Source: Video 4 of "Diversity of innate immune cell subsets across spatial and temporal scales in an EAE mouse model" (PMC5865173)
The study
The authors induce experimental autoimmune encephalomyelitis (EAE, a multiple sclerosis model, by MOG peptide immunisation) in Thy1-CFP//LysM-EGFP//CD11c-EYFP reporter mice. They follow innate immune cells, axons and vessels using flow cytometry, tissue sections and repeated two-photon imaging of the dorsal spinal cord through a glass window in live mice.

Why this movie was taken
It is one of several time-lapse clips illustrating the shape and motility of fluorescent immune cells in the cord. In the paper's in vivo figure, green is LysM-EGFP (neutrophils, monocytes and cells derived from monocytes), red is blood vessels, yellow is CD11c-EYFP, cyan is CFP neurons/axons and blue is dura mater collagen. The movie is assumed to use the same colours; its frames carry no labels. It is a single panel, 50 frames, 100 by 100 pixels. Day after induction, frame interval and scale are not given.

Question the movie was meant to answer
What shape do the EGFP+ cells have, do they move or change shape over time, and how are they positioned relative to the structures around them?

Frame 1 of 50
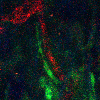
This is the dorsal spinal cord of a living mouse with EAE, in which T cells primed against myelin normally reactivate in the cord and its coverings and recruit innate cells from blood. In EAE generally, neutrophils and monocytes leave through inflamed venules, enter the perivascular space and may cross the glia limitans into the tissue, where monocytes become macrophages or dendritic-like cells. LysM-EGFP marks this myeloid group without separating its members, so shape and motility offer extra clues: patrolling or infiltrating cells should travel, while settled macrophages may stay put and move only their processes.

Here a wide vessel, possibly a venule, lies near a capillary-calibre vessel. Alongside the thin one, but separated from it by a narrow gap, an EGFP+ cell, or several end to end, stretches into a slender strand that follows the vessel's course. That suggests a cell outside the lumen, perhaps guided by the perivascular space or by parallel axon tracts. A stouter EGFP+ body sits near the strand's lower end, another elongated cell lies farther from the vessel, and diffuse EGFP signal probably comes from cells out of focus. CFP axons and CD11c-EYFP are not clearly resolved. One frame cannot show whether any cell is migrating.

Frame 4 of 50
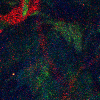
The EGFP+ strand beside the thin vessel holds its place and course through frame 3, dimming without visibly crawling or retracting. That fits a settled or slowly moving cell lying along the vessel, although a few frames of unknown spacing cannot exclude slow migration. The thin vessel becomes clearer and appears to branch from the wide one, so the two are probably one connected vascular bed rather than merely neighbours.

At frame 4 the strand and thin vessel fade together while other myeloid cells appear; this abrupt, shared change, with a small sideways shift, points to a different tissue depth, not cells leaving or arriving. A broad curved profile sharpens where faint signal already existed, supporting the out-of-focus reading, and a short arc at the vessel junction runs faintly into it. A newly seen elongated EGFP+ cell, separate from that arc, lies across the wide vessel. Its oblique path suggests a position on or over the wall, but an intraluminal cell remains possible. Mixed signal could be overlap or CD11c-EYFP.

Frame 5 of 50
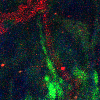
The EGFP+ strand beside the thin vessel reappears on much the same course, still separated from the vessel by a narrow gap. A cell that had crawled off would be unlikely to return to the same track, so this strengthens the depth-change reading of frame 4 and a settled or slow cell lying along the vessel. The curved profile blurs and the cell across the wide vessel disappears as the strand returns. That mostly fits refocusing, though the crossing cell could also have been carried off in blood.

The strand now leads down to a bright, stout EGFP+ mass with a small rounded body beside it, and further EGFP+ cells lie across the vessel. The strand could be a long process of that mass or a separate cell touching it. The group is probably several myeloid cells gathered near the vessel, as in EAE perivascular infiltrates, but the depth shift prevents calling the extra signal recruitment.

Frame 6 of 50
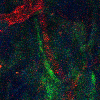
The EGFP+ strand keeps its length and its narrow gap from the thin vessel, even though vessels, strand and the distant elongated cell all shift sideways together. A shared shift means that the cord or the whole animal moved, perhaps with breathing or pulse, not that cells crawled. A cell that stays in register with the vessel is behaving like a settled or slow perivascular cell, though spacing between frames is unknown.

The stout EGFP+ mass dims sharply, and its small rounded neighbour and the cell lying across the vessel largely fade, while the wide vessel sharpens. This mostly fits another slight change of depth, so the mass and strand probably lie at different levels; fast departure of the small rounded cell cannot be excluded. With the mass dimmer, the strand's lower part can be seen angling past it and continuing along the vessel. My earlier suggestion that the strand is a process of the mass now looks less likely than a separate cell passing over or beside it.

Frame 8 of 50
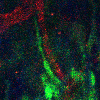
The EGFP+ cells hold their positions around the thin vessel, and signal that faded at frame 6 returns in place. The stout mass brightens again on the same spot, with a fainter lobe beside it that is probably the small rounded neighbour. An irregular EGFP+ cell or pair across the vessel, faint at frame 7, becomes distinct at frame 8. Because the wide vessel dims at the same time, a depth change explains this better than recruitment, and rapid departure of these cells at frame 6 now looks less likely.

The strand's shape is also clearer: a thin upper thread abruptly meets a thicker lower segment. This could be one myeloid cell with a slender process, or two cells end to end. A dim gap separates the lower segment from a short arm of the mass, supporting separate cells. Their different shapes suggest a mixed perivascular group, but EGFP cannot identify the subsets, and no crawling is evident.

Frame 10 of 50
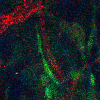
The EGFP+ cells again stay where they are, and repeated depth shifts are now revealing how they are layered. The stout mass fades and narrows over frames 9 and 10, and the irregular cell near the vessel blurs. The wide vessel is dim too at frame 9, then sharpens at frame 10 as the broad curved profile strengthens. A similar trade-off between mass and wide vessel occurred at frame 6, so the mass and irregular cell may lie at a different level from the wide vessel, although frame 9 breaks the pattern; emigration or death need not be invoked.

The strand keeps its course and its gap from the thin vessel. Its upper tip fades, but the lower end does not advance, so this is not convincing retraction or crawling. The abrupt step in thickness seen at frame 8 has softened into a more even taper, which weakens the case for two cells end to end and makes one elongated cell more plausible. A vessel segment also shows more clearly beside the irregular cell, suggesting that this cell, too, is perivascular, although overlap in depth remains possible.

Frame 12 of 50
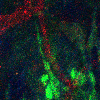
The EGFP+ myeloid cells still form a stable cluster around the thin vessel. At frame 12 the stout mass and its rounded neighbour return brightly where they were seen before, while the wide vessel dims. This third swing between the same two levels supports a depth shift rather than new recruitment, and suggests that these cells persist while out of view.

This level shows more of the cluster. A broader, dimmer EGFP+ body fills the space between mass and strand, so at least three cells or lobes may be packed together. The strand's lower part, smooth and thick at frame 11, now looks knobbly and runs into that body. The one-cell reading from frame 10 is therefore less secure, and contact with the mass is possible again.

The irregular cell resolves into a compact bright part and a dimmer part overlapping the vessel, probably two perivascular cells. The distant cell gains a faint lower tail, more likely brought into focus than extended. No cell clearly crawls.

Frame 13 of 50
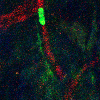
A myeloid cell has probably just entered the thin vessel from the blood: a very bright, smooth EGFP+ rod now fills the vessel's width just below its junction with the wide vessel. It follows the vessel's slight bend, and blood label continues above and below but is largely missing within it, as expected of a leukocyte squeezed into a narrow lumen and displacing plasma. The thin vessel was visible in earlier frames without this cell, so arrival by flow fits better than refocusing, though depth also changed here. A faint waist allows for two cells in file, and movement during the scan could exaggerate the length. Whether it is lodged, crawling or passing through cannot yet be judged.

Outside the lumen, the strand's upper thread keeps its place and its gap from the vessel. The mass and irregular cells fade as another vessel sharpens beneath the irregular pair, consistent with the repeated depth swing and with their perivascular position.

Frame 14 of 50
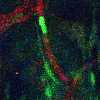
The rod-shaped EGFP+ cell is moving along the thin vessel, away from the junction, so it is not firmly lodged. It has advanced a little under half its own length, while the vessels and the distant myeloid cell barely shift, so cord motion cannot explain the displacement. Blood label has refilled the lumen behind it, which strengthens the intraluminal reading. Its length is nearly unchanged and its leading half looks narrower, as if the cell is deforming to fit the lumen. Such a short step suggests slow passage, either pushed by blood against wall friction or crawling on endothelium; the unknown frame interval prevents choosing. Two cells in file remain possible, as do two similar cells caught one after the other.

A weaker EGFP+ streak, absent one frame earlier, now lies along the wide vessel and is probably another blood leukocyte, although an overlapping cell is not excluded. Outside the vessels, the strand's lower segment and the distant cell brighten in place while the upper thread fades, again fitting a depth change rather than migration.

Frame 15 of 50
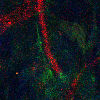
The rod-shaped EGFP+ cell has cleared the stretch of thin vessel where it sat, so it was a passing blood leukocyte held up only briefly. Blood label now fills the vessel without a break through that site and up to the wide vessel. Because the lumen is sharply in view, refocusing cannot explain the loss. A weaker, rounder EGFP+ body now lies at the vessel's far visible end, where none was seen before, and label stops against it. It is probably the same cell, dimmer because it is leaving the focal plane, although a second leukocyte is possible. If it is the same cell, it travelled almost three of its own lengths after a step of under half a length, which favours a slow squeeze followed by release into flow over steady crawling.

If it travelled with the flow, blood runs away from the junction here, which weakens my reading of the wide vessel as a draining venule. The EGFP+ streak in the wide vessel is also gone, as expected of a cell in blood.

Outside the lumen, the strand's upper thread reappears on its old course with a small knob, while its lower segment, the mass and the distant cell blur: depth change again, not migration.

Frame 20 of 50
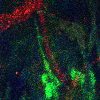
The EGFP+ myeloid group stays in its perivascular territory, and none of its members shows net migration. The passing leukocyte probably does move on: at frame 16 the faint EGFP+ body at the thin vessel's far end lies slightly farther along the vessel's line, and by frame 17 it is gone. That supports exit downstream, although a depth change at frame 17 also dims the vessel and no second rod follows.

The strand regains its whole length on its old course by frame 17, as the thin vessel fades. The distant cell and the irregular pair return in their known places, and at frame 20 the stout mass and its rounded neighbour brighten abruptly. This order fits a change of depth, although slowed perfusion could also dim the thin vessel. A small patch of mixed signal also appears across the thin vessel's origin from frame 18.

At frame 20 the strand runs without a clear break from its thread into the thicker segment, then on to a pointed end beside the vessel. This supports one elongated cell, with the mass and rounded body packed against it and a dark gap partly between them, though optical overlap could mimic contact. The wide vessel is now bright together with the mass, so my earlier suggestion that they occupy separate levels was too firm.

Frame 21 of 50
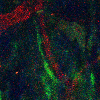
The strand looks like an elongated myeloid cell separate from the mass. It stays a smooth, nearly unbroken line from its fine upper thread through the thicker segment, tapering toward the thin vessel, while the mass loses more than half its signal and its rounded neighbour almost disappears. The strand's lower part dims only slightly, so the two fade in the same direction but very unequally. They probably lie at partly different depths, and some of the apparent packing at frame 20 may be optical overlap; the strand's knobbly lower outline probably came from its neighbours rather than from remodelling.

The irregular pair dims in place, and the distant cell narrows to a slim body with a faint tail. This shared change fits refocusing, not coordinated contraction or departure.

The small patch of mixed signal still lies across the thin vessel's origin, where blood label is weak. Because label ran through this point without a break at frames 15 and 16, the weakness does not argue against a connection. No cell visibly migrates.

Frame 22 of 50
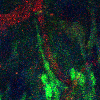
The myeloid cells are still holding their perivascular niches. The stout mass, its rounded neighbour and the irregular pair all return brightly at once in their known places, while the curved profile hardly changes. Separate cells brightening together within one frame fits refocusing far better than recruitment, so these cells probably persisted unseen at frame 21.

The pair is now clearly two parts: a compact, upright EGFP+ body beside the vessel and a broader, mottled one overlapping it. Their different outlines suggest two cells, perhaps at different depths or activation states. Mixed signal in the broader one could be vessel overlap or CD11c-EYFP.

The strand's thread keeps its course, but its lower segment again looks patchy and merges into the dim body beside the mass. Because strand and mass are visible together, their depths must partly overlap, so close packing remains possible. The rounded body adjoins the mass across a slight waist, so it could be a lobe of the same cell. No cell visibly crawls.

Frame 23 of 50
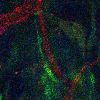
The myeloid cells do not visibly migrate; another change of depth separates the layers of this perivascular group. The stout mass, its rounded neighbour and the irregular pair fade together where they sat, as at frame 21, while the curved profile stays as it was. Simultaneous dimming of separate cells argues against departure.

The fading pair uncovers a fine capillary running obliquely through its territory, so vessel overlap now explains the mixed signal in the broader cell at frame 22 better than CD11c-EYFP does. At least one of the pair probably lies against this capillary's wall, above or below it.

The strand's lower segment narrows to a crisp taper alongside the thin vessel, clear of the dim mass. Its patchy, merged outline at frame 22 therefore probably came from overlapping neighbours, though contact at another depth remains possible. Blood label in the thin vessel again reaches close to the wide one, in keeping with their connection.

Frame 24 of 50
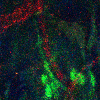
The irregular pair is holding a perivascular position around the fine capillary. Both EGFP+ parts return at full strength where they were at frame 22, now with the capillary visible in the same frame, running up to them, between and partly over them, and out below. The compact part lies on one side and the mottled part largely on the other, so they probably flank the vessel rather than simply sitting above or below it, as I suggested at frame 23. They nearly join around a small dark centre, so one cell wrapping the capillary is also possible.

The mass and its rounded neighbour brighten in place too, and the strand's thread blurs as its lower segment turns patchy beside the dim body. The cluster was bright at frames 20, 22 and 24 and dim at 21 and 23, an alternation that suggests rhythmic cord motion, perhaps breathing, rather than cell activity. No cell visibly migrates.

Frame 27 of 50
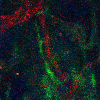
The strand again looks like one long, settled myeloid cell lying beside the thin vessel. At frame 25 its EGFP signal runs smoothly from a fine thread near the wide vessel into the thicker segment, then past the mass toward the vessel's lower course. By frame 27 the thread and lower segment are separated by a dim stretch, but both keep their track. Uneven focus along a sloping cell explains this better than the cell splitting or retracting, although two cells end to end remain possible.

The mass and irregular pair stay bright at frame 25, then fade in place over the next two frames while the fine capillary persists through the pair. This gradual loss breaks the strict bright-dim alternation I noted, so breathing is a less secure explanation than irregular cord motion or slower drift in depth. Blood label now runs almost continuously from the wide vessel into the thin one, strengthening their connection. No cell visibly migrates.

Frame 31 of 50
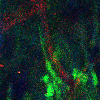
The perivascular myeloid cells are holding their places while depth changes expose different parts of the same niche. At frame 28 the EGFP+ strand runs as one smooth taper from its thread near the wide vessel to the mass, in focus together with the thin vessel. This favours a single elongated cell and explains the dim stretch at frame 27 as uneven focus.

Also at frame 28, a compact EGFP+ body appears at the thin vessel's lower end, close to where one lay at frame 15, and is gone at frame 29. Blood label stops against it, so a second blood leukocyte may be passing, though one frame cannot show its path.

The mass and irregular pair brighten at frame 28, fade over frames 29 and 30, then return in place at frame 31, with the rounded neighbour now a compact body nearly separate from the mass. While the pair is out of view, the fine capillary runs unbroken through its site and slants toward the thin vessel's lower course, so the two may join. The pair therefore probably lies mostly above or below this capillary, and my flanking reading at frame 24 was too firm.

At frame 31 diffuse EGFP signal partly overlaps the thin vessel. Fainter signal there at frames 22, 24 and 25, when the mass was also bright, favours a blurred neighbour over a blood leukocyte.

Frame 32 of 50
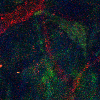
The myeloid cells are probably still in their niche, but a larger depth excursion has brought another layer of it into view. The EGFP+ mass, its rounded neighbour, the irregular pair, the distant cell and most of the strand lose signal together within one frame, while the wide vessel and fine capillary sharpen. So many separate cells are unlikely to leave or die at once.

The curved profile returns strongly, with a faint arc reaching back to the small patch at the thin vessel's origin. It could be one broad cell with a long process toward the vessel wall, or two cells in line. Its mixed signal follows its own outline, where no vessel runs, so the cell probably carries CD11c-EYFP, with or without EGFP. In gliomas of LysM-EGFP//CD11c-EYFP mice, EYFP marks microglia and dendritic-like cells whose bodies stayed immobile for an hour [PMC4872227], which would suit its fixed place here. The patch is not the crossing cell of frame 4: both were visible then, apart from each other, and the crossing cell has not clearly returned, so that cell may have been in blood.

The diffuse signal over the thin vessel at frame 31 goes with the mass, which fits refocusing.

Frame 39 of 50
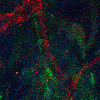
The myeloid cells keep their niches after the large depth excursion: the strand and distant cell return in place by frame 33, so the loss at frame 32 was not emigration. At frame 38 the EGFP+ strand is a smooth taper along the thin vessel with the mass barely visible, supporting a separate elongated cell. A knob on its thread recurs at the same site, so nothing suggests crawling.

Blood label fills the thin vessel without a break from the wide one at frames 34–35, making their connection much more secure; it then dims, and no second rod-shaped leukocyte is seen.

The patch at their junction recurs in one place, favouring a wall-associated resident over a cell carried in blood. The curved profile persists and sends a faint tail toward the fine capillary, so it may be a branched cell contacting two vessels, though overlap is possible. At frame 38 both parts of the irregular pair brighten briefly beside and over that capillary, the compact one more distinctly, so one cell or two cannot be decided. The mass stays dim longer than before, so its persistence is less certain.

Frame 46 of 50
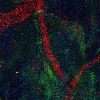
The perivascular myeloid cells have kept their niches. The stout mass flares back in its old place at frame 40, together with the distant cell and part of the irregular pair, then fades by frame 43, which largely settles my frame 39 doubt about its persistence. At frame 40 the EGFP+ strand tapers past the mass to a small knob near the fine capillary. The knob fades as focus changes, so neither extension nor contact is shown.

At frames 44–45 the strand and thin vessel are sharp together with a dark gap between them, the strongest support yet for a cell outside the lumen. By frame 46 blood label fills the thin vessel evenly, with no trapped leukocyte, though label alone does not measure flow.

The junction patch persists as a small arc across the thin vessel's origin, and a faint thread reaches toward the curved profile at frames 40–43. This favours a wall-associated resident, possibly a process of that cell; its mixed signal could be CD11c-EYFP or vessel overlap. No cell visibly crawls.

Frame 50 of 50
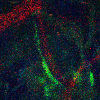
The myeloid cells still in view end the movie in the niches where they began, with no net crawling. At frame 50 the EGFP+ strand is again one continuous taper, from its fine thread near the wide vessel to a thicker lower end. The distant cell is a compact rod, and the broader, mottled part of the irregular pair reappears over the fine capillary, while the compact part stays faint. The stout mass and its rounded neighbour remain dim throughout, so whether they persist to the end is not shown; the junction patch and fine capillary have become clearer since the start, which suggests that the imaged depth drifted away from the mass. The thin vessel fades at frame 50, which suggests a slightly different depth, although reduced perfusion is not excluded.

At frame 47 the strand and thin vessel are sharp together across a dark gap, and the vessel's lower end nearly meets the fine capillary, supporting a join. At frame 48 the curved profile sends a tapering process toward the junction patch, strengthening the reading of one large cell reaching the vessel wall.

Elongated, stable cells along vessels fit perivascular macrophages or settled monocyte-derived cells, but EGFP cannot prove this. Only the rod in the bloodstream clearly travelled; slow migration could be missed without a known frame interval.

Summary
In EAE generally, neutrophils and monocytes leave inflamed cord vessels and gather around them, and some monocyte-derived cells then settle. LysM-EGFP marks this whole group without separating its members. Here, most EGFP+ cells behaved as settled residents of a small vascular niche. From frame 1 to frame 50, a long tapering cell kept its course beside a thin vessel, usually across a narrow dark gap. A stout mass with a rounded neighbour, an irregular pair at a fine capillary and a distant rod-shaped cell repeatedly faded and returned in place (together at frames 12, 20, 22, 24 and 31, partly at 40). Separate cells dimming together fits motion changing the imaged depth better than departure and recruitment. The mass stayed dim after frame 42 while the junction patch and fine capillary became clearer over the movie, which fits slow drift in depth, so its survival in place to the end is not shown. Only one cell clearly travelled: an EGFP+ rod filled the thin vessel at frame 13, advanced a little under half its length at frame 14 and had left that stretch by frame 15, when a weaker body, probably the same cell, lay at the vessel's far end. Other EGFP+ bodies seen briefly in or over vessels (frames 4, 14 and 28) may also be blood leukocytes. The frame interval is unknown, so no speed or duration follows.

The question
The movie answers this partly. Shapes are fairly clear: a slender taper (frames 28, 38, 50), a stout, lobed mass and compact or mottled bodies (frames 20, 22), and a smooth rod inside a vessel (frame 13). Settled cells show no net migration, but slow crawling or fine process movement could be hidden by depth changes, so remodelling is not resolved. The rod moved and narrowed at its leading half (frames 13–15). For position, the taper runs beside the thin vessel (frames 44–45, 47), and the pair overlaps the fine capillary (frames 24, 50 for its mottled part), without proving wall contact. Relations to axons and dura are not answered.

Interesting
First, the rod displaced blood label at frame 13, and label refilled behind it at frame 14. A leukocyte may briefly plug a narrow vessel and interrupt its perfusion; in mouse cortex most individual capillary stalls last under 8 seconds [PMC10495839]. Crawling is the alternative: in EAE cord vessels, monocytes crawl on endothelium both with and against the blood [PMC5332504], but the long jump by frame 15 favours release into flow if it was one cell. I am fairly sure it was intraluminal, but not of its subset or of any stall. Faster line scans with plasma dye and Ly6G or Ly6C labelling would test this.

Second, the taper follows the vessel for a long distance yet stays separate from it. It could be a perivascular macrophage, or a myeloid cell guided by parallel axons. I am moderately sure it is extraluminal and one cell. Depth stacks with CD206, laminin and astrocyte endfoot labelling would place it.

Third, the curved profile sends a faint process toward a patch at the vessel junction (frames 32, 40–43, 48). Its mixed signal follows its own outline rather than a vessel, so it probably carries CD11c-EYFP, with or without EGFP; in gliomas of the same reporter mice, double-labelled cells are monocyte-derived dendritic cells [PMC6816183]. It might be an antigen-presenting cell at the wall. I am moderately sure of the reporter, but contact with the wall is uncertain because overlap could mimic it. Spectral unmixing of EGFP and EYFP with motion-corrected stacks would help.

